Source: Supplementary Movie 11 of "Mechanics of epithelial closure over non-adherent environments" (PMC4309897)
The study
The authors print fibronectin patterns that surround an uncoated region blocked with Pluronics, a polymer cells do not stick to. They seed epithelial cells on the fibronectin and film how the sheet behaves at the gap, varying gap size and shape, cell-cell adhesion, proliferation and contractility.

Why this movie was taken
It is the proliferation-inhibition test. HaCaT human keratinocytes were kept in 2 mM thymidine, which blocks proliferation, for 24 h, then trypsinized, seeded at high density on the pattern, left 1–2 h to adhere, washed, and imaged still in 2 mM thymidine. Single panel, phase contrast; no fluorescent reporter in the cells is described. The red tint marks the fibronectin-coated adhesive area; the dark circle is the non-adhesive gap, 100 µm in diameter. The printed clock runs from 00:00 to 19:44 h; 75 frames, so about 16 min apart if evenly spaced. Scale bar 50 µm.

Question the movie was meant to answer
How does the cell sheet behave around and over the non-adhesive gap when cell proliferation is inhibited?

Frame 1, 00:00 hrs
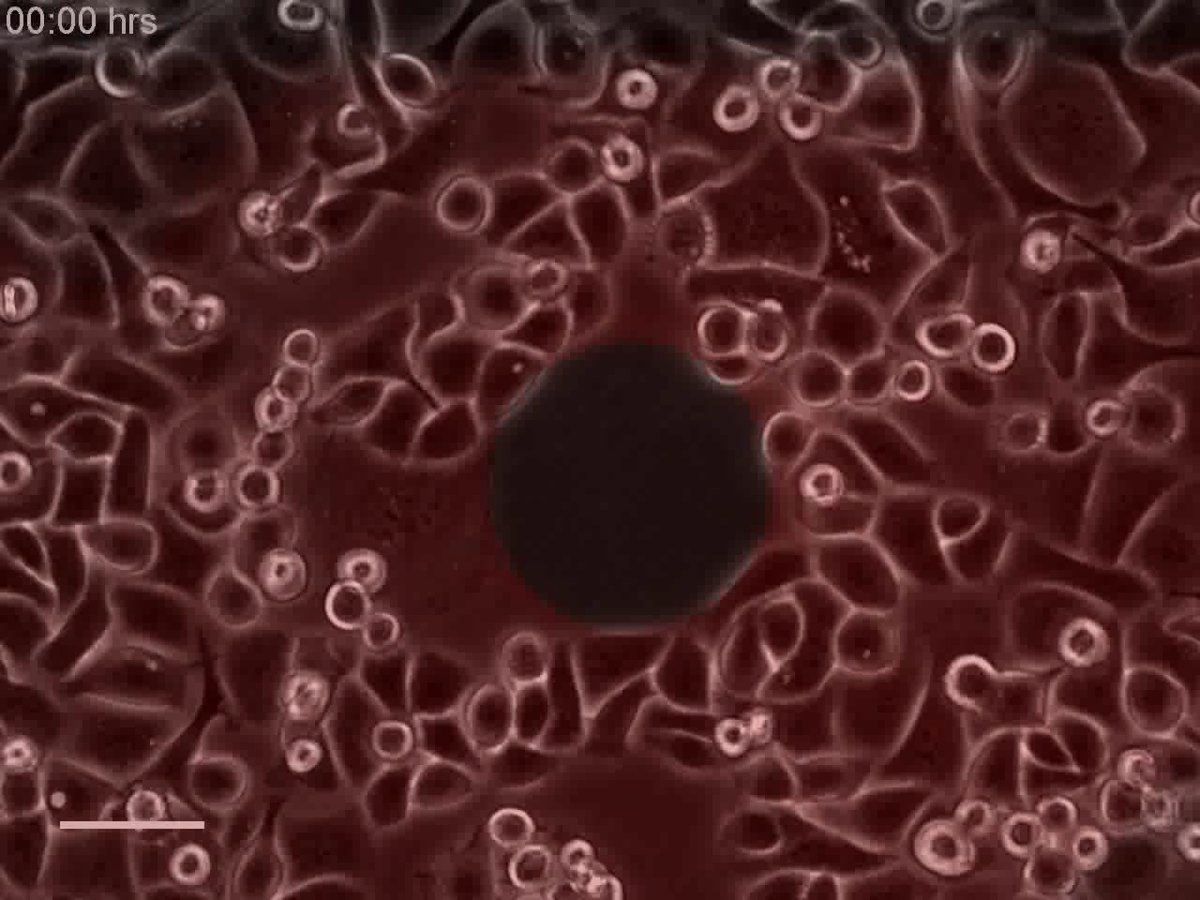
These HaCaT keratinocytes are assembling an epithelial sheet around a 100 µm island they cannot hold on to. On fibronectin, integrins anchor each cell, so actin-driven lamellipodia can spread and crawl. Cadherin junctions couple neighbouring cells, letting their actomyosin pull on one another. Over the Pluronic-blocked circle integrins find no ligand, so crawling should fail there. Cells could cover it only as a suspended sheet, held by junctions and drawn in by tension at its edge, perhaps through a contractile actin cable. Division could help by adding cells and crowding the margin. Excess thymidine unbalances nucleotide pools and stalls DNA synthesis, so the movie asks what migration, spreading and contractility can do largely without new cells.

At present the sheet is incomplete. Spread, polygonal cells already share borders in patches, while many round, phase-bright cells have yet to flatten or are only loosely attached, as expected soon after seeding. Cells reach the gap above left, below and on the right. Only rounded cells at the upper right and right rim bulge a few micrometres past the boundary, which needs no grip beyond their own footing; no flattened cell clearly extends over the gap. Left of the gap the fibronectin looks largely bare, although faint granules there could belong to a very thin cell. A few cells are unusually broad, possibly because they kept growing while blocked from dividing.

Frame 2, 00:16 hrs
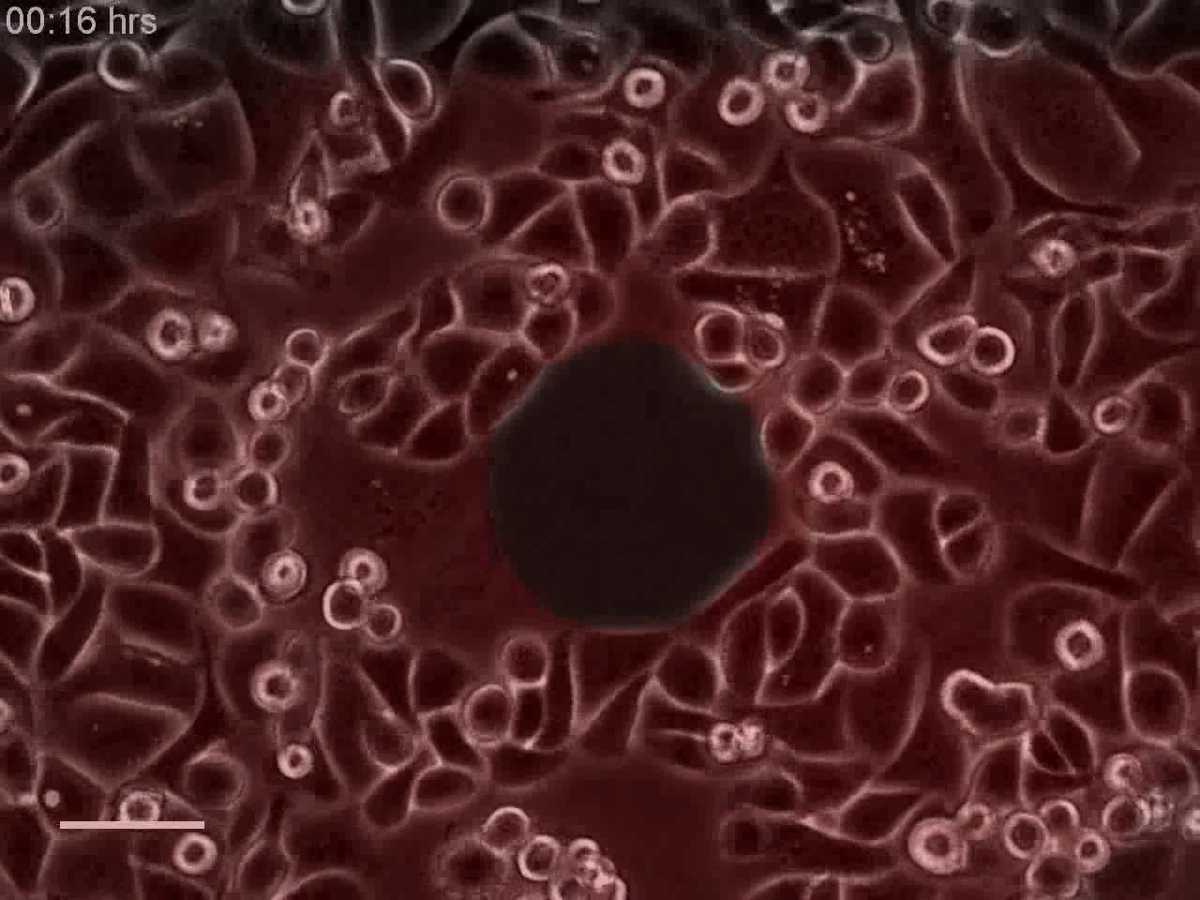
The keratinocytes are still turning attachment into sheet, and over these 16 minutes the change is in individual cells rather than in advance over the gap. Below and left of the gap, one rounded cell loses most of its bright phase halo and becomes a faint outline among its neighbours. It is thinning as it spreads, probably because new integrin contacts let actin push its edge outward. Above the gap, a cell with a beaded, perhaps blebbing margin becomes smooth-edged and fits against its neighbours, as expected when its cortex settles and junctions form.

Other cells have not committed: the chain of round cells left of the gap barely changes, while a few bright ones shift position and are probably only weakly attached. The granules on the apparently bare fibronectin persist with slight rearrangement, modestly favouring a very thin cell there.

Most cells bordering the gap stay at its rim, consistent with a lack of adhesion beyond it; the rounded pair at the upper right still bulges several micrometres past it.

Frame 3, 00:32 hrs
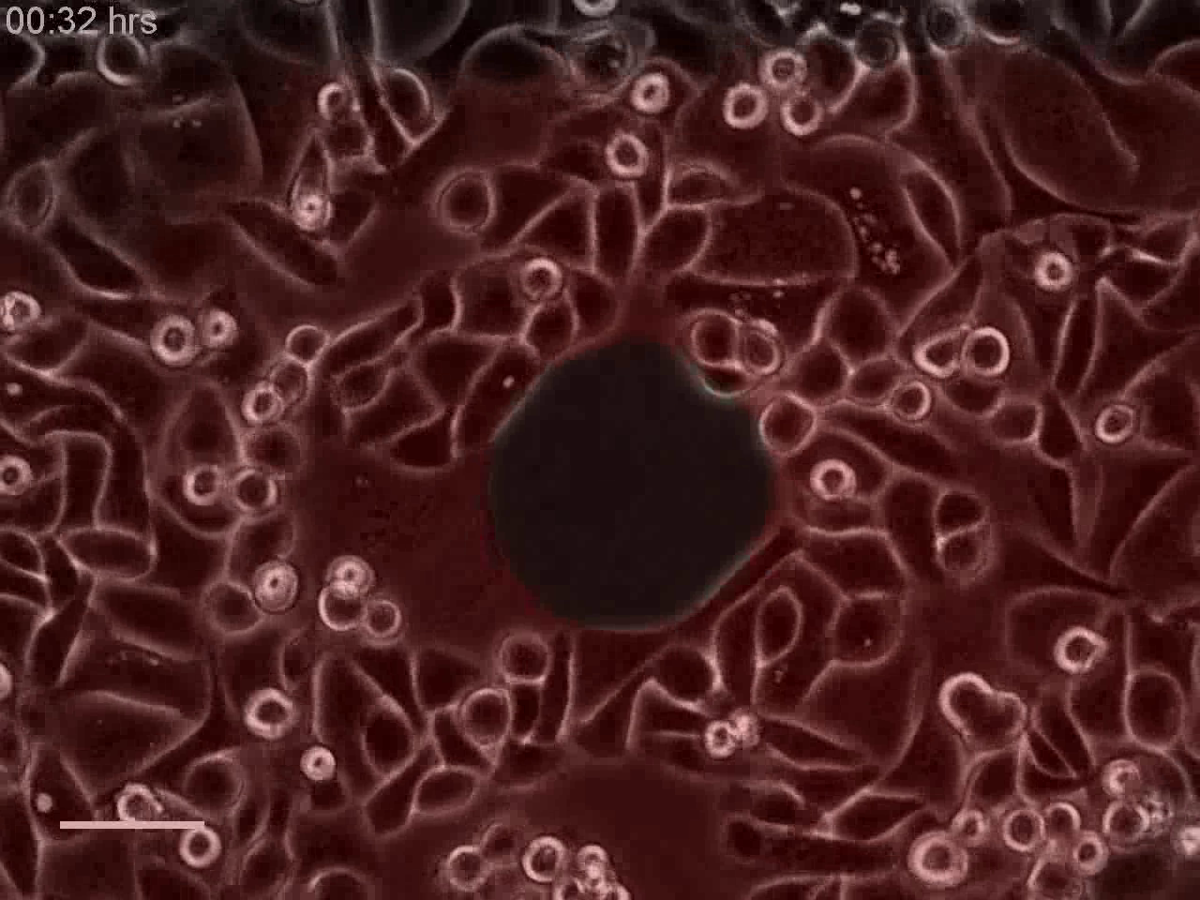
The keratinocytes are now mainly rearranging the sheet they have started, and the gap stays almost empty. Far left of it, cells that met along straight, sharp-cornered borders now meet along curved ones, their contacts apparently intact. Border shape reflects the balance between cortical tension, adhesion and neighbouring pulls, so these cells are probably pushing and crawling while still coupled. Above the gap, a broad cell rounds its upper outline, and farther left a spindle-shaped cell becomes distinct.

Attachment also continues cell by cell: one member of the round chain left of the gap dims and broadens, a sign of flattening, so that chain is no longer static. Its brightest neighbours stay round, and several drift in different directions, fitting weak anchorage rather than coordinated migration.

At the upper right rim, the rounded pair bulges farther, to nearly 10 µm past the boundary. At the lower right, a slender cell lies along the rim with its free edge slightly inside it, probably because it can grip fibronectin on only one side. No cell bridges the gap, and the fibronectin to its left still lacks a clear cell border.

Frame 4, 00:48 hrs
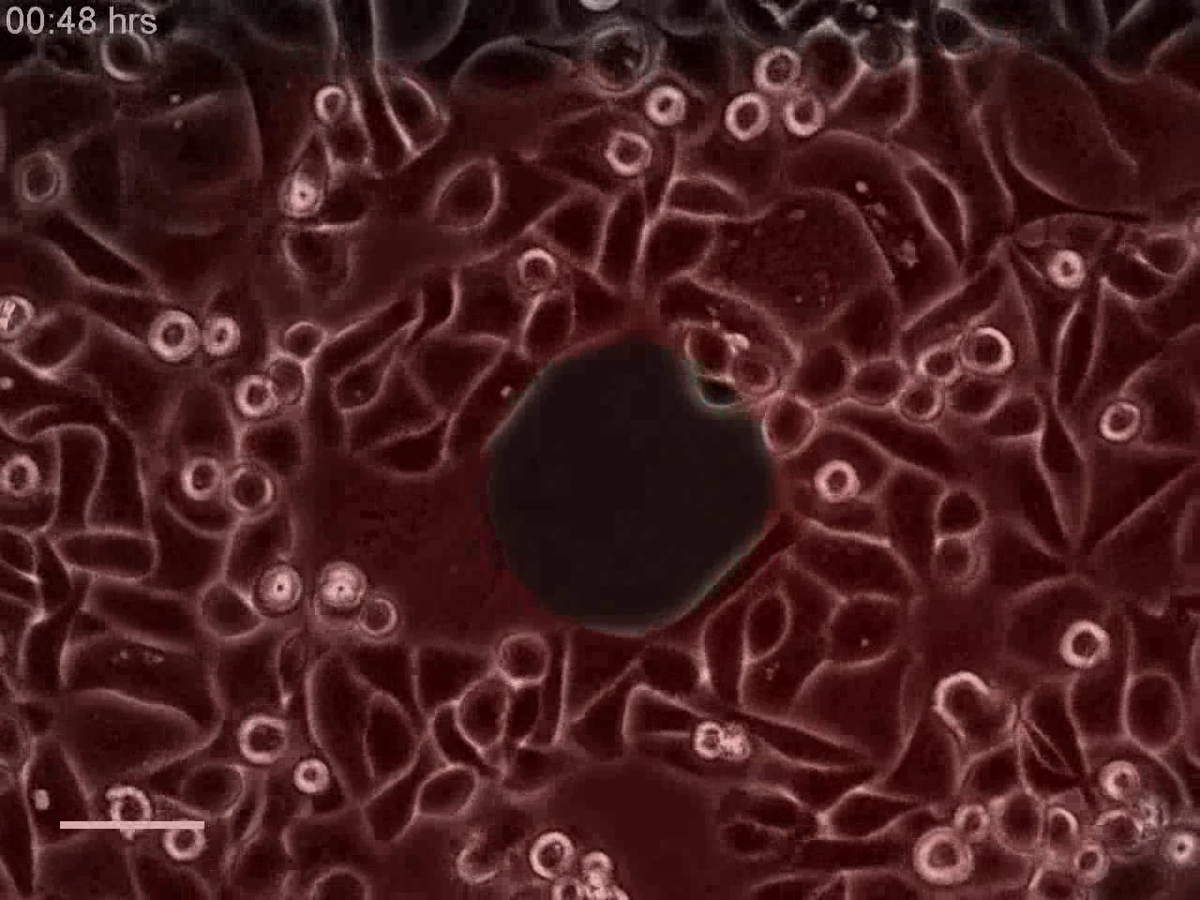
The keratinocytes above and to the right of the gap are redistributing space, and cells at the rim now reach clearly past their adhesive footing. The broad cell there pushes its lower border toward the gap, and the granule-bearing neighbour below it narrows into a band against the rim. The rounded pair in front of it loses its separate outlines, and a rounded lobe now bulges about 14 µm into the gap.

The broad cell is probably spreading by lamellipodia on fibronectin and squeezing its neighbours, so the lobe may be cell body displaced over the edge while still held by its junctions and attached side. A bleb or active protrusion is also possible. No division is evident here, so spreading alone could supply the crowding.

Elsewhere, a rounded cell above left lengthens into a leaf shape and the spindle-shaped cell broadens, while the fibronectin left of the gap still shows no clear cell border.

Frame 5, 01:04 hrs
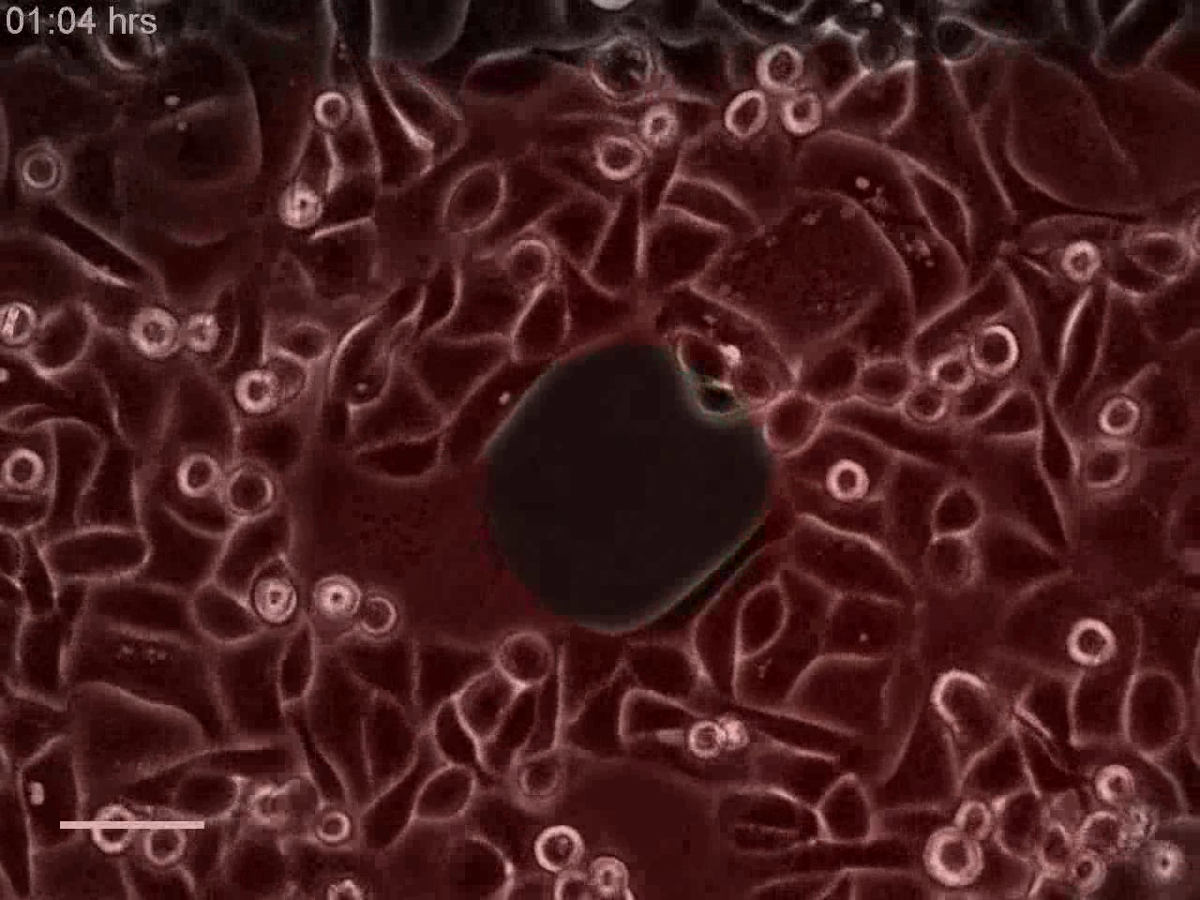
The keratinocytes at the rim now extend their small gains over the gap instead of pulling back. The lobe at the upper right persists and broadens into a shallow lip about 16 µm deep between its neighbours. A bleb usually retracts within a few minutes, so this favours displaced cell body or a sustained protrusion, held by its junctions and attached side. The broad cell behind it becomes more angular, with straighter borders, suggesting that neighbours now pull on its corners. At the lower right, the slender cell's free edge runs nearly straight and has moved to about 10 µm inside the boundary, so it cuts across the curve of the rim, as expected if that edge is under tension; an actin cable is possible but cannot be seen here.

Farther out, anchorage still sorts the cells. Below left of the gap, a narrow cell becomes a sharply outlined leaf between neighbours, while nearby round cells shift position or lose their clean outline, fitting weak attachment. The left rim does not advance.

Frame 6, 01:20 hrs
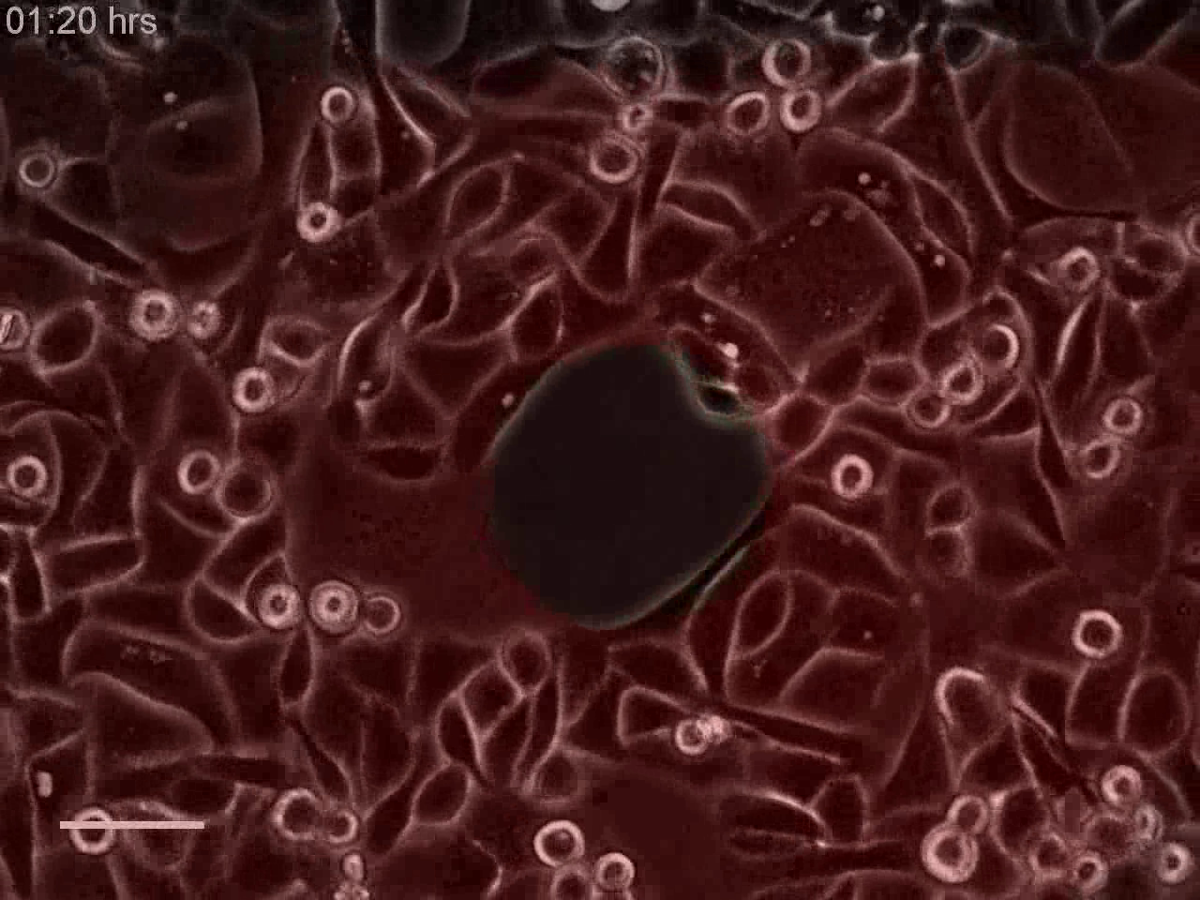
The keratinocytes are still fitting more cells into the sheet while their reach over the gap grows only at the lower right. Above the gap to the left, a rounded cell loses its halo and becomes a faint outline among its neighbours, and another does much the same well below the gap. Both are probably flattening as integrin contacts mature, adding covered area without division.

Spreading also redistributes space: left of the gap, a lens-shaped cell narrows as the border above it moves down, suggesting a push from its neighbour. Farther up and left, a granular area shows more clearly where a sharp border faded, perhaps another very thin, broad cell.

At the upper right rim, the overhanging lip persists while its internal outlines flatten, so the crowded cell is reshaping without losing its hold. At the lower right, the slender cell keeps its straight free edge, now about 12–15 µm past the boundary, and a thin bright sliver opens behind it. The cell is therefore probably spanning the rim between anchored ends, parting from the fibronectin along its middle.

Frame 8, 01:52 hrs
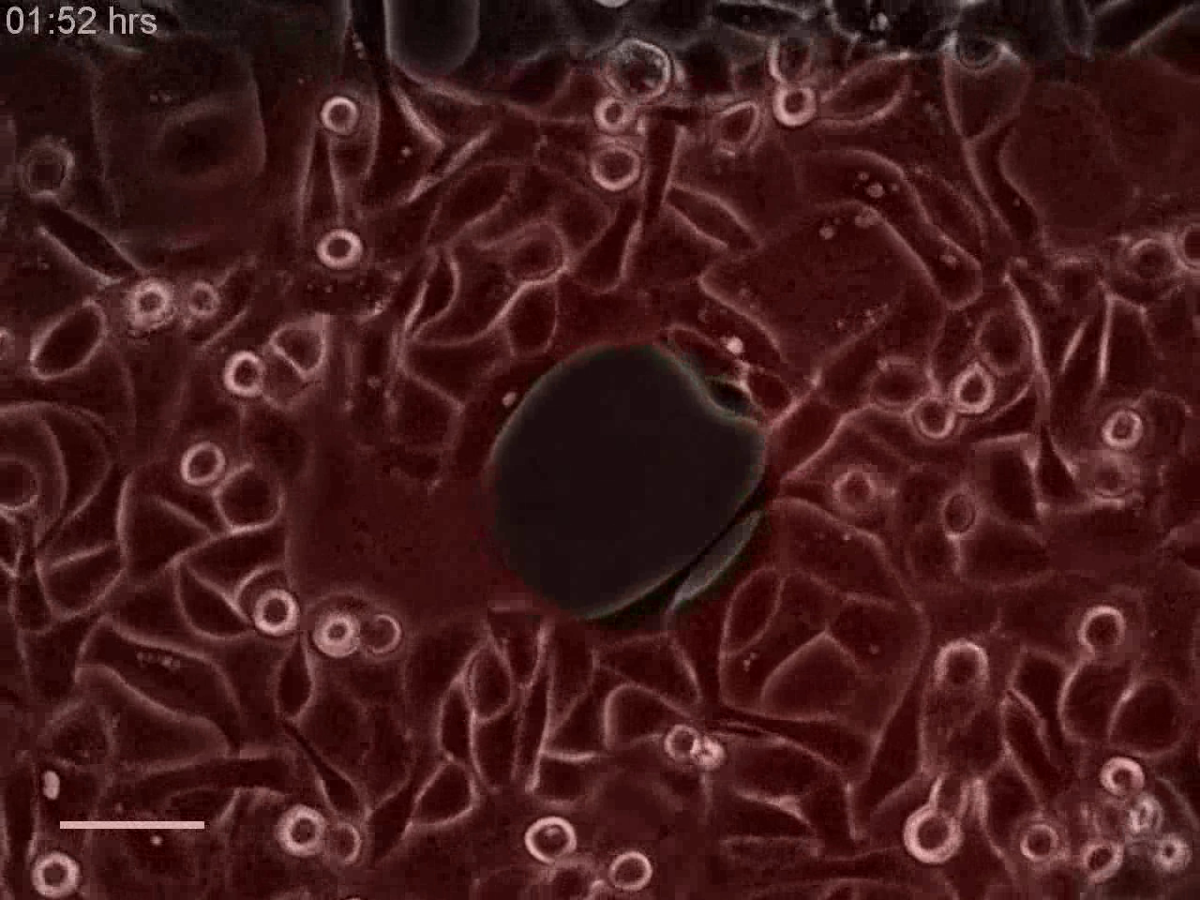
The keratinocytes at the lower right rim are now building a clearer bridge over ground they cannot grip. The slender cell spans the curve of the boundary like a chord, reaching farther along the lower rim, and the sliver behind it widens into a pale lens between cell and fibronectin. The lens is featureless and edged by halos on both sides, so it is most likely an enclosed opening over the gap rather than a thin part of the cell. The straight free edge suggests a cell held taut between anchored ends. At the upper right, the lip loses its sharp notch and becomes a smooth bulge, as edge tension would produce.

Behind this margin, a round cell right of the gap stays bright until 01:36, then rapidly loses its halo by 01:52, probably flattening into the sheet. Below the gap, a rounded cell gives way to narrow cells pointing toward the rim, which suggests crowding or pulling. No division is evident, and the left rim still does not advance.

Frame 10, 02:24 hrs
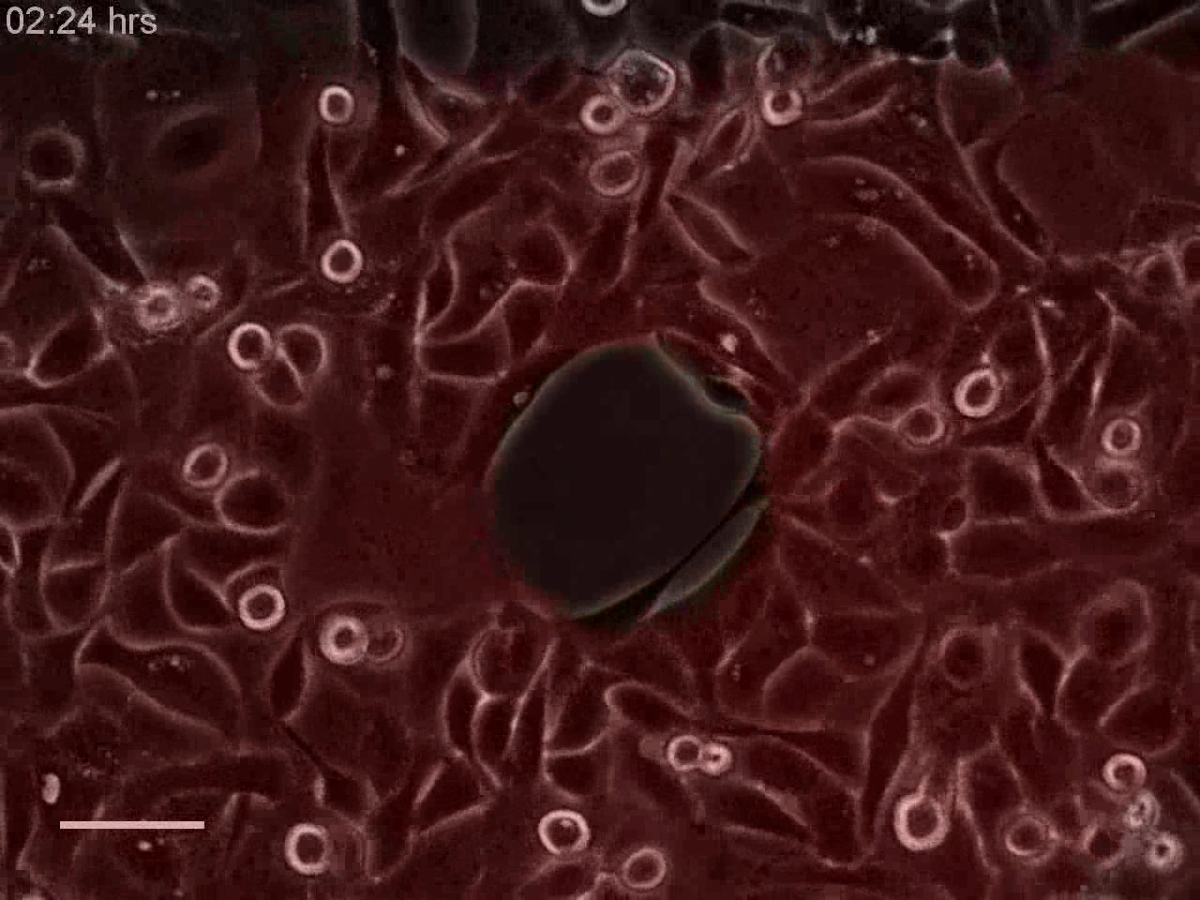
The keratinocytes right of the gap are flattening in quick succession, so the sheet gains covered area there without any clear division. The round cell near the rim, whose halo had begun to fade, loses it fully and becomes a dark, flat cell among its neighbours. Farther out, one cell's bright hump sinks to a faint ring, probably the thicker region around the nucleus, and another round cell widens and dims mostly in the last 16 minutes. As new integrin contacts let actin spread these cells, nearby borders shift and become more angular, so the newcomers are probably taking up space and pressing on their neighbours.

That crowding is not yet driving a large advance. At the lower right, the enclosed opening lengthens along the rim behind the taut free edge, so the bridge now hangs free over a longer stretch while its ends stay attached. At the upper right, the suspended edge extends along the top of the rim. A short straight margin may also be starting at the upper left; the lower left still holds at the boundary.

